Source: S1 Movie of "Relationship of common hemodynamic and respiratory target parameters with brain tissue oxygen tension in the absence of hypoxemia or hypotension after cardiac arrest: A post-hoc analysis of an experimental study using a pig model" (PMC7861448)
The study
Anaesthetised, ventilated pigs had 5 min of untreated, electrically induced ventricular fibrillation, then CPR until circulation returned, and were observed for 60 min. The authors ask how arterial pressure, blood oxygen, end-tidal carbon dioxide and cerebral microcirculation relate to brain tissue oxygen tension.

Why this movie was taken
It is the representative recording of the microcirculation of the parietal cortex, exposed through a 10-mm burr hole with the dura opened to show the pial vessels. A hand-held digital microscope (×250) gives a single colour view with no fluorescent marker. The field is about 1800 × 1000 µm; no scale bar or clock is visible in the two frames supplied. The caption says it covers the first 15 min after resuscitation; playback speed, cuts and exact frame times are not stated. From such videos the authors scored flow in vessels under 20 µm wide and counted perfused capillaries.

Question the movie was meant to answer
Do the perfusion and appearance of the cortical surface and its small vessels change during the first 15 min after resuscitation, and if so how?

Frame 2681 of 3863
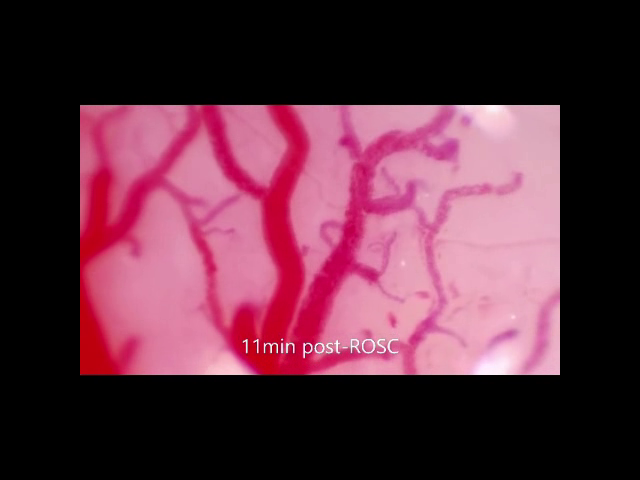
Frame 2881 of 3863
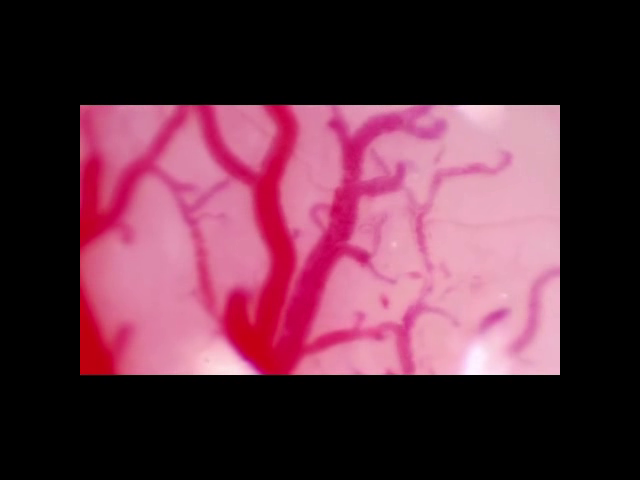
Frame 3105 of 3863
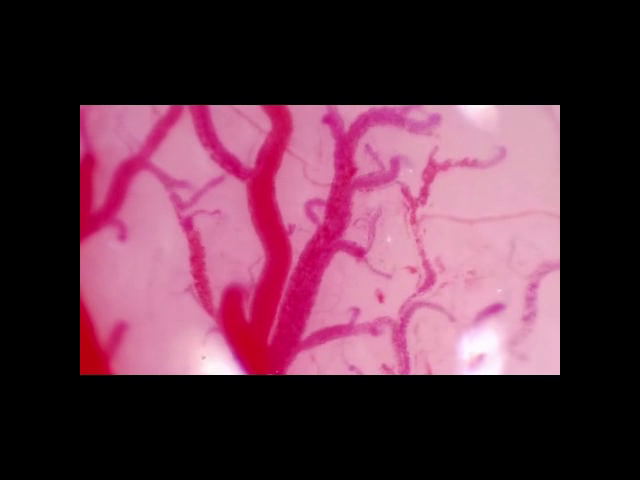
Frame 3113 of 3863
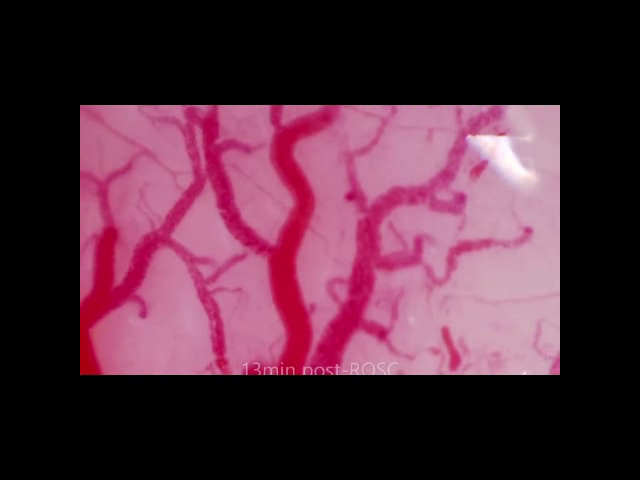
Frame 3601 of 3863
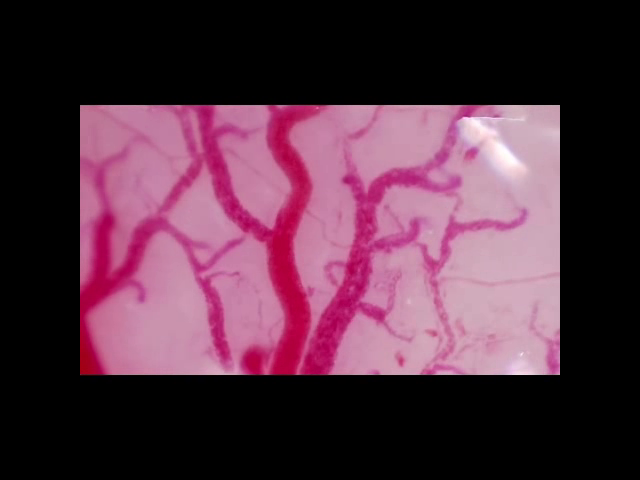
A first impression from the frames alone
Venous reversal and recovery repeat clip by clip: the 12- and 13-minute clips start reversed, the 14-minute clip starts nearly still, and each ends with forward flow. Seen (earlier tracking notes): clumps move upstream at the start of the 12- and 13-minute clips, stop, then accelerate downstream. The 14-minute clip starts nearly still and also accelerates. Arteriolar contrast rises within the same clips and is lost again by the next. The 10-minute clip instead decelerates from forward flow, and the 11-minute clip is already reversed. Inference: such repetition relative to recording starts suggests that placing the microscope transiently compresses veins or cortex when perfusion pressure is low. If not, it is a slow oscillation of inflow or venous pressure sampled by chance at a similar phase. Either reading matters: one exposes a measurement artefact in flow scoring, the other a shared instability of the circulation.

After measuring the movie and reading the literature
Brain surface veins reverse, then recover, within seconds
In one resuscitated pig, blood in small brain-surface veins ran backwards, stopped and ran forwards again within seconds in three of the six one-minute clips taken 10 to 15 minutes after its heart restarted; why is untested.

What cannot be tested comes first: this is one pig and one movie, without pressure, contact force, frame rate or uncut footage. The cause is therefore open.

What is seen is firm. After resuscitation the cortex flushed and then paled. From 10 minutes on, red-cell clumps become visible and veins can be tracked; the tracker passed its controls. In 3 of 6 late clips (12, 13, 14 min) the hooked vein, its stem and the right-trunk loop run backward, stop and run forward, the hook turning 91, 70 and 42 frames in. The 10-min clip decelerates, 11 is backward throughout, and 15 is forward, peaks and slows. The left lower vein turns later, at 161 and 140 frames.

Faint vessels, probably arterioles, gain 62-84% of contrast in clips 12-14, while immobile dark spots change by up to about 10%. At 3-9 min they are flat, but at 1-2 min they rise 14-19% and at 10 min fall 21%. Vein speed follows their contrast beyond shared trend in 8 of 12 vein-clip pairs in clips 12-15; it fails in all 3 pairs of clip 13 and all 5 of clips 10-11.

The first reader suspected that placing the microscope compresses veins that then recover. Clips 11 and 13 do open with settling drift. Clips 12 and 14 do not, and still turn; clip 14 opens with flow decelerating; clip 15 loses flow at its end. So placement at each clip start fits poorly. A slowly changing axial hand force remains possible: image scale is steady within clips, but shifts by about 1% between 14 and 15, and force need not change scale. Hand-held probes are known to slow venules (PMC2915944).

I favour, at about even odds, a slow change in driving pressure, most simply inflow, in a bed where flow is so low that connected veins can reverse. Different turning times in different veins show that a single shared signal is not enough. No period was established.

The paper reports paling and per-minute scores only; I viewed both figures and both tables. Slow cerebral vasomotion is known, the nearest paper opened being PMC12715225. What is left as new is a seconds-scale reversal and recovery of pial veins after arrest, for which I found no report. If it is not the probe, a flow score from one short clip per minute depends on when it was taken.

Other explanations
1. Microscope placed at clip start compresses veins and is then released (first reader's lead). About 0.12. For: 2 of the 3 turning or trough-starting patterns fall at the clip start; settling drift opens clips 11 (31 px) and 13 (16 px); hand-held probes slow or stop venules (PMC2915944). Against: 2 of the 3 turning clips (12 and 14) have under 2 px lateral motion and no scale change; 11 settles without recovery; 14 starts by decelerating.

2. Slowly varying axial force from an instrument left in place. About 0.25. It could give every phase and would act only once vessel pressure is low; a probe resting on bone or tissue need not change image scale. The 14-15 scale step favours it; nothing here excludes it.

3. Slow venous or intracranial pressure waves. About 0.10. Right atrial pressure was recorded by the authors, but no trace is given.

4. Tracking, focus or drift artefact. About 0.03. Controls pass and static objects are nearly steady; clip 11 loses focus (sharpness 16.4 to 13.3), so its contrast is unreliable.

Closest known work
Nearest opened: PMC12715225 (passages read): arterial vasomotion near 0.1 Hz on rat cortex, stronger at low blood pressure, associated with low tissue oxygen. Same: slow surface-vessel fluctuation. Different: rat, no arrest, no vein reversal in passages read.
PMC9671599 (passages read): vasomotion of about 2 cycles/min in injured human brain; no vessel view or flow direction.
PMC11778705 (passages read): same microscope, pial flow after arrest in pigs under a closed window, sampled each minute; no vein reversal in passages searched.
PMC2915944 (passages read): force from hand-held probes slows or stops sublingual venules; the same artefact class, not brain.
PMC3013104 (abstract opening only): 4-12 per min cerebral flow oscillation in rats. PMC5561008 (opening only): review of flow after arrest.
Left as new: seconds-scale reversal and recovery in pial veins after arrest, seen in one pig. Searches found no match, but reach only open titles and abstracts.

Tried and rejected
First velocity run crashed before its synthetic test; rerun. A check contrast of mid_thin at 11-12 min and right_horiz at 4 min was mislocated and discarded. Raw r values were replaced as evidence by detrended surrogate tests, which fail in clip 13 and in 10-11. Loop-contrast correlation is 0.24 in clip 15 and left vein is -0.65 in clip 10 over 13 points: noisy, not supportive. Lead-lag of arterioles over veins: inconsistent, not claimed. Ventilation rhythm in image motion: none dominant, so no frame-rate calibration. A fixed-period oscillator is not claimed. Tissue blanching test was uninformative because lighting may vary. Axial force could not be measured; image scale is only a proxy.

